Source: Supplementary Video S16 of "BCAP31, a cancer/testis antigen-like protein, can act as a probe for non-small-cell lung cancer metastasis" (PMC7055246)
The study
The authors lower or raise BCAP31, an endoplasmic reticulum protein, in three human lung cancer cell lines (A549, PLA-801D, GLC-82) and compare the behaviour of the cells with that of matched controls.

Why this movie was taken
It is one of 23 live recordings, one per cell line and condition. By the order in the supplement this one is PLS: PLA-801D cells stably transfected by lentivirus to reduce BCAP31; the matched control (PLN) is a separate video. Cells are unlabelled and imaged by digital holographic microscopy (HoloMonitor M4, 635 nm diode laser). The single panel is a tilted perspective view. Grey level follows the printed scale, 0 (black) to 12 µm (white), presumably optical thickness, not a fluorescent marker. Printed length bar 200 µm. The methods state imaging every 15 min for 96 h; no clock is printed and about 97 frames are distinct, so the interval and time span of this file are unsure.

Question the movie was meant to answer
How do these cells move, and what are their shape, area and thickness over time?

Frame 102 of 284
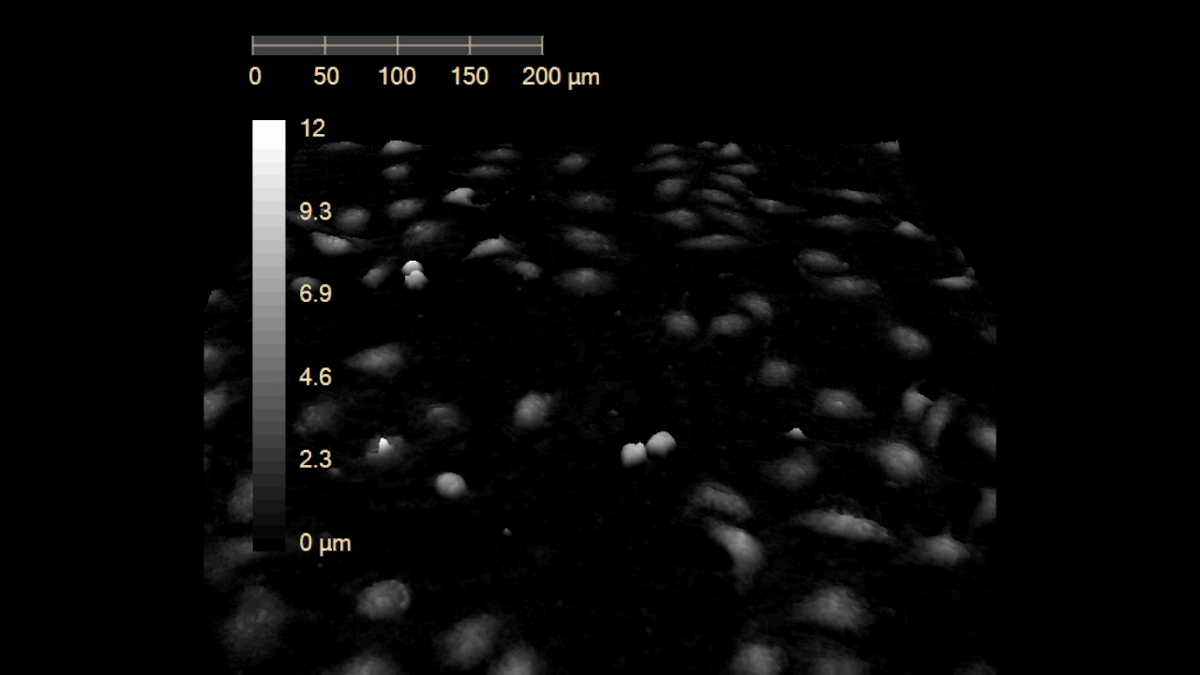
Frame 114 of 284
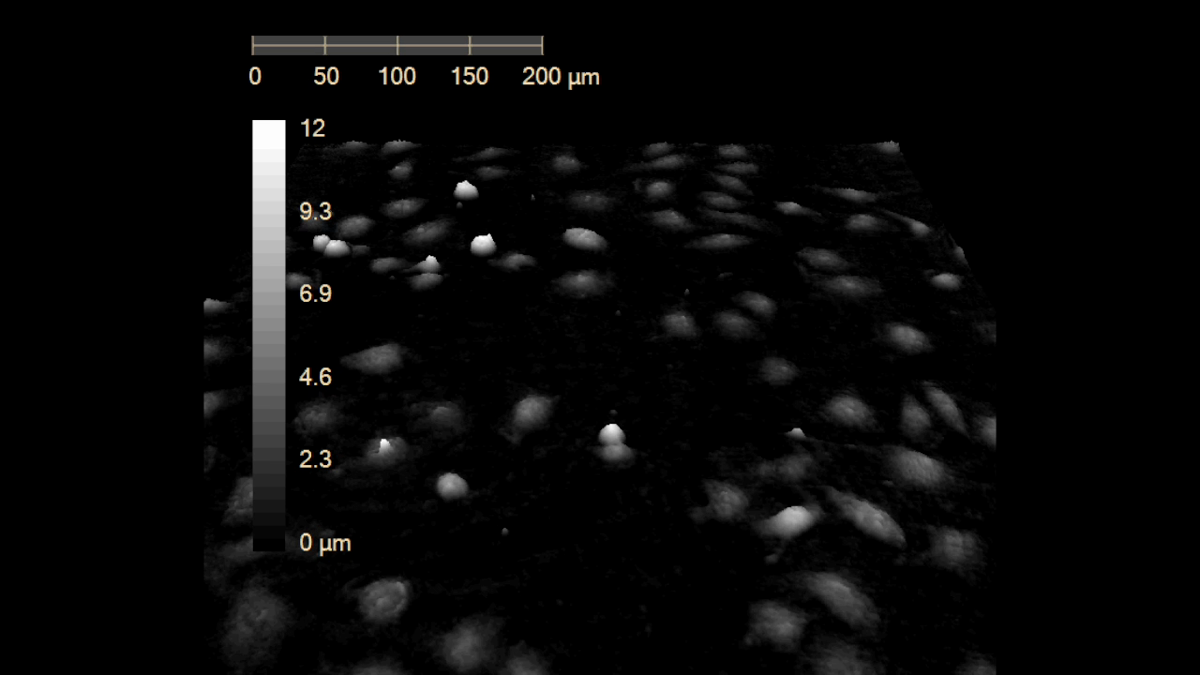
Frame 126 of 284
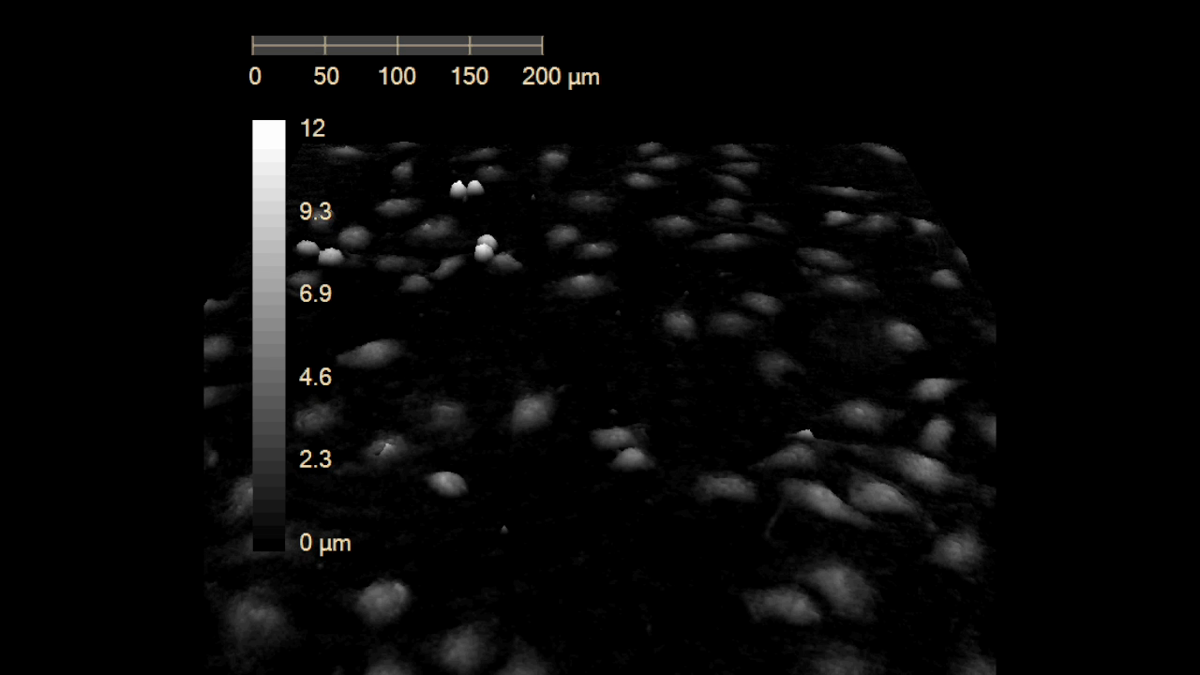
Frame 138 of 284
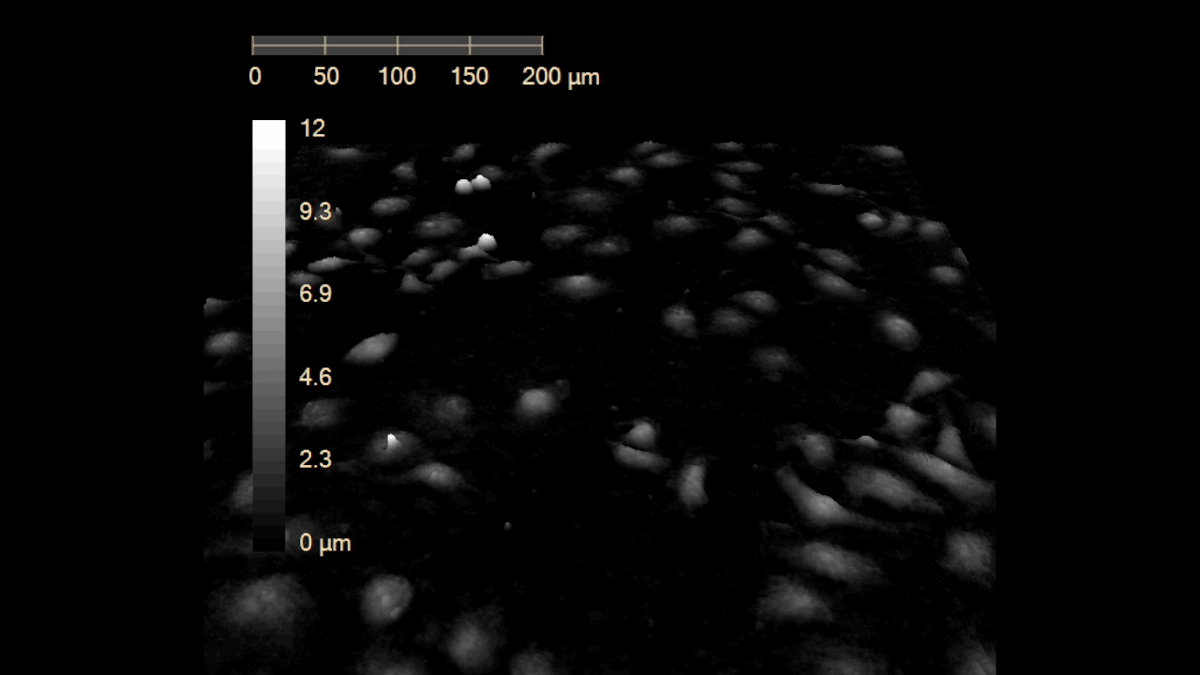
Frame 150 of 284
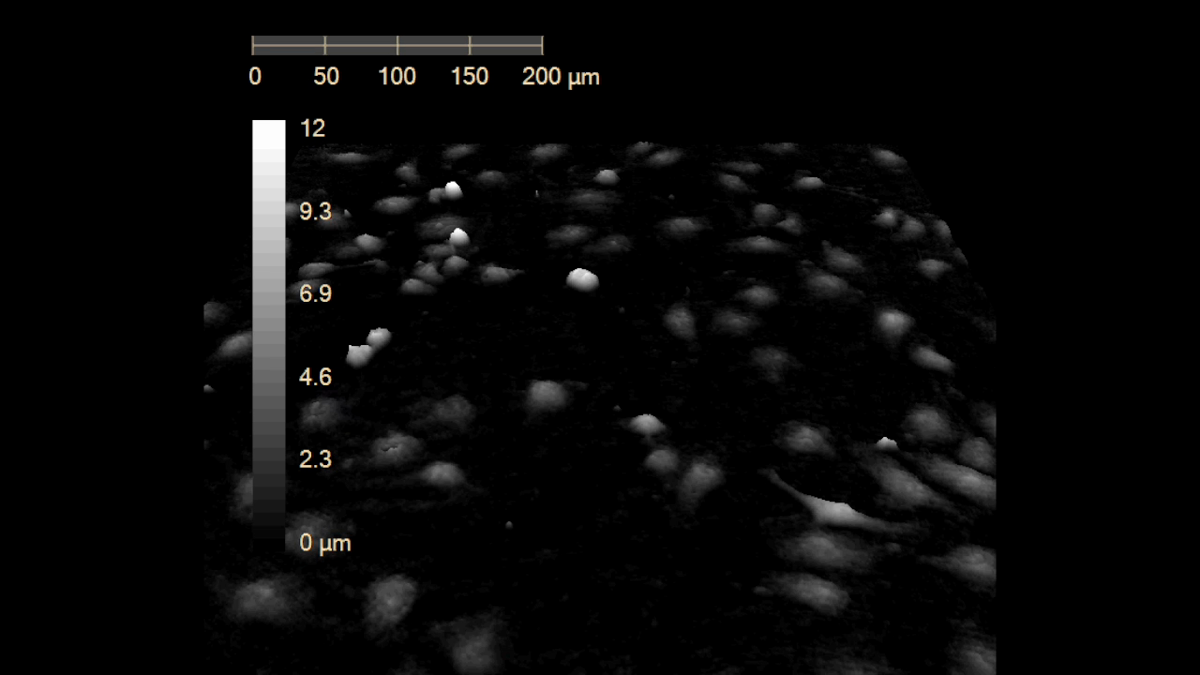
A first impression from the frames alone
Touching sister cells seem to swivel mostly in one rotational sense after cytokinesis. Frames: the central pair's axis starts nearly horizontal (102-105), becomes oblique (113), then upright (114) and tips past upright (121-126), a counterclockwise turn as displayed. The right-edge pair, the left pair, the front-right pair (194 to 198) and the late front-right pair (258 to 276) seem to turn the same way; the second central pair does so slightly (210 to 218). The pair split at 174 seems to turn the other way as it spreads, and the central pair partly turns back later (146). Established: cell doublets rotate in other systems, and actomyosin cortices can generate handed torque. Inference: residual cortical flow in sisters still pressed together may have a handed bias. The sample is tiny, read by eye from sparse images, and some turning may just be unequal migration. A viewing tilt distorts the angle but not the sense of rotation, provided the display is not mirrored.

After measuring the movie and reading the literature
Newborn sister cells turn, mostly both ways
Lung cancer sister cells often swivel around each other just after dividing, but the one-way turning reported in this movie holds for 6 of the 7 pairs that were picked and not for the other 18 (6 one way, 8 the other); a small counterclockwise excess over five movies loses significance for total turn when the scoring is fully automatic (54 against 43 of 112 pairs).

The tests that would settle this are missing or went against it: scoring was not blinded, no other cell line was scored, no perturbation exists, and the fully automatic count gives no significant net bias (54 counterclockwise, 43 clockwise, of 112 pairs; +2.6 +/- 2.9 degrees).

When these lung cancer cells divide they round up, cleave, and the sisters stay pressed together for a few images before spreading. The first reader saw several pairs swivel counterclockwise and suggested a handed twist left from cytokinesis. The swivels are real. The strong one-way pattern in this movie is not.

Each image is held for six frames, giving 48 distinct time points. After rectifying the tilted view and fitting two blobs to every pair, the central pair turns +87 degrees, the right-edge pair +65, the left +40, the second central +35; the frame-174 pair turns -47. The late front-right pair first turned 35 degrees clockwise, in an image absent from the stills, for a net +9. Six of seven named pairs are counterclockwise, yet the 18 unnamed ones average -0.6 +/- 5.8, six against eight. All 25 give no significant bias.

Four other movies of the same line, including the control, were new to the first reader though scored by me knowing the question. There 47 of 77 pairs turned counterclockwise and 18 clockwise; over 102 pairs the mean is +8.9 +/- 2.6. Interphase neighbours did not turn (-0.3 +/- 1.7, 168 pairs, only 2 in the main movie) and the field did not rotate. The excess survives correction for starting angle and height, but is not significant for starting angles of 90 degrees or more, or at the back of the field.

It shrinks as hand choice is removed: +5.5 +/- 3.2 under a fixed cut rule, then the automatic result above. Only the first step after cleavage stays positive throughout (automatic +3.3 +/- 1.4, 48:30, t p=0.017, sign p=0.054), reversing in mirrored images. One movie, PLO, carries much of it. With one movie per condition, nothing can be said about BCAP31.

The likeliest account is two-way turning read as one-way from striking examples, with at most a small bias. Its cause is untested: spreading and crawling are inferred, and no cortex is visible. Handed cortical flows skew worm embryo divisions (PMC7394549) and Caco-2 cells rotate internally clockwise (PMC12387757), so a weak bias is plausible. The paper's passages and Figs 2 and 3 do not consider sister rotation. Blinded scoring of all 23 videos, with known image orientation and 1-2 min imaging, would decide.

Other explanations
1. Handed cortical torque (reader's idea). Untested: no cortex, actin or myosin is visible and no drug was used. For: weak pooled first-step bias; first and later rotation correlate r=0.25, p=0.02, which smooth achiral turning would also give. Against: 27 of 102 pairs turn CW and several reverse. About 0.12.
2. Non-blind curation or tracking choices account for the residual bias. For: net falls from +8.9 to +5.5 to +2.6 n.s. as hand choice is removed. Against: first step stays positive in all three scorings (+4.4, +4.5, +3.3); part of the fall may be tracking noise. About 0.5.
3. Viewing tilt or tall-cell displacement. Starting axes are skewed within some movies, so it could contribute; against, the regression constant and height-corrected mean survive. About 0.1.
4. Stage or field rotation: excluded, at most 0.051 deg per step.
5. Aliasing: most single steps are well below 60 deg, but a few merged pairs are ambiguous.

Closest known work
PMC7394549 (opened), nearest: C. elegans AB-lineage divisions show handed counter-rotating cortical flows that skew the division axis by about 20-27 deg. Same: axis turns in one sense around cytokinesis. Different: embryo, consistent bias, flows and torque measured.
PMC12387757 (opened): isolated human Caco-2 carcinoma cells rotate nucleus and cytoplasm clockwise from above; rotation resumes in two-cell colonies after division. Same: carcinoma line with handed rotation. Different: rotation within cells, not the sister axis.
PMC4269833, PMC10942803, PMC6527183, PMC12677580: abstract openings only, not opened.
Left as new, if real: a weak signed bias of the sister-sister axis in an adherent human cancer line. My title and abstract searches found no such measurement, which is limited coverage.

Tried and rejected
Local-peak tracking lost merged pairs and locked onto neighbours; replaced by the two-blob fit, failures re-seeded or cut after inspection. Debris-like bright needles, a multipolar division, some pairs under the scale bar and some edge pairs were excluded. Sequences were cut by eye with the numbers visible; three of the 102 pairs (main 103 and 104, PLO 6) were wholly or mostly read by eye, and two more had one step read by eye. Fixed-rule and automatic versions were added for this reason. The first automatic run returned nothing and was rerun faster. Not done: blinded scoring, other cell lines, faster imaging, any perturbation.

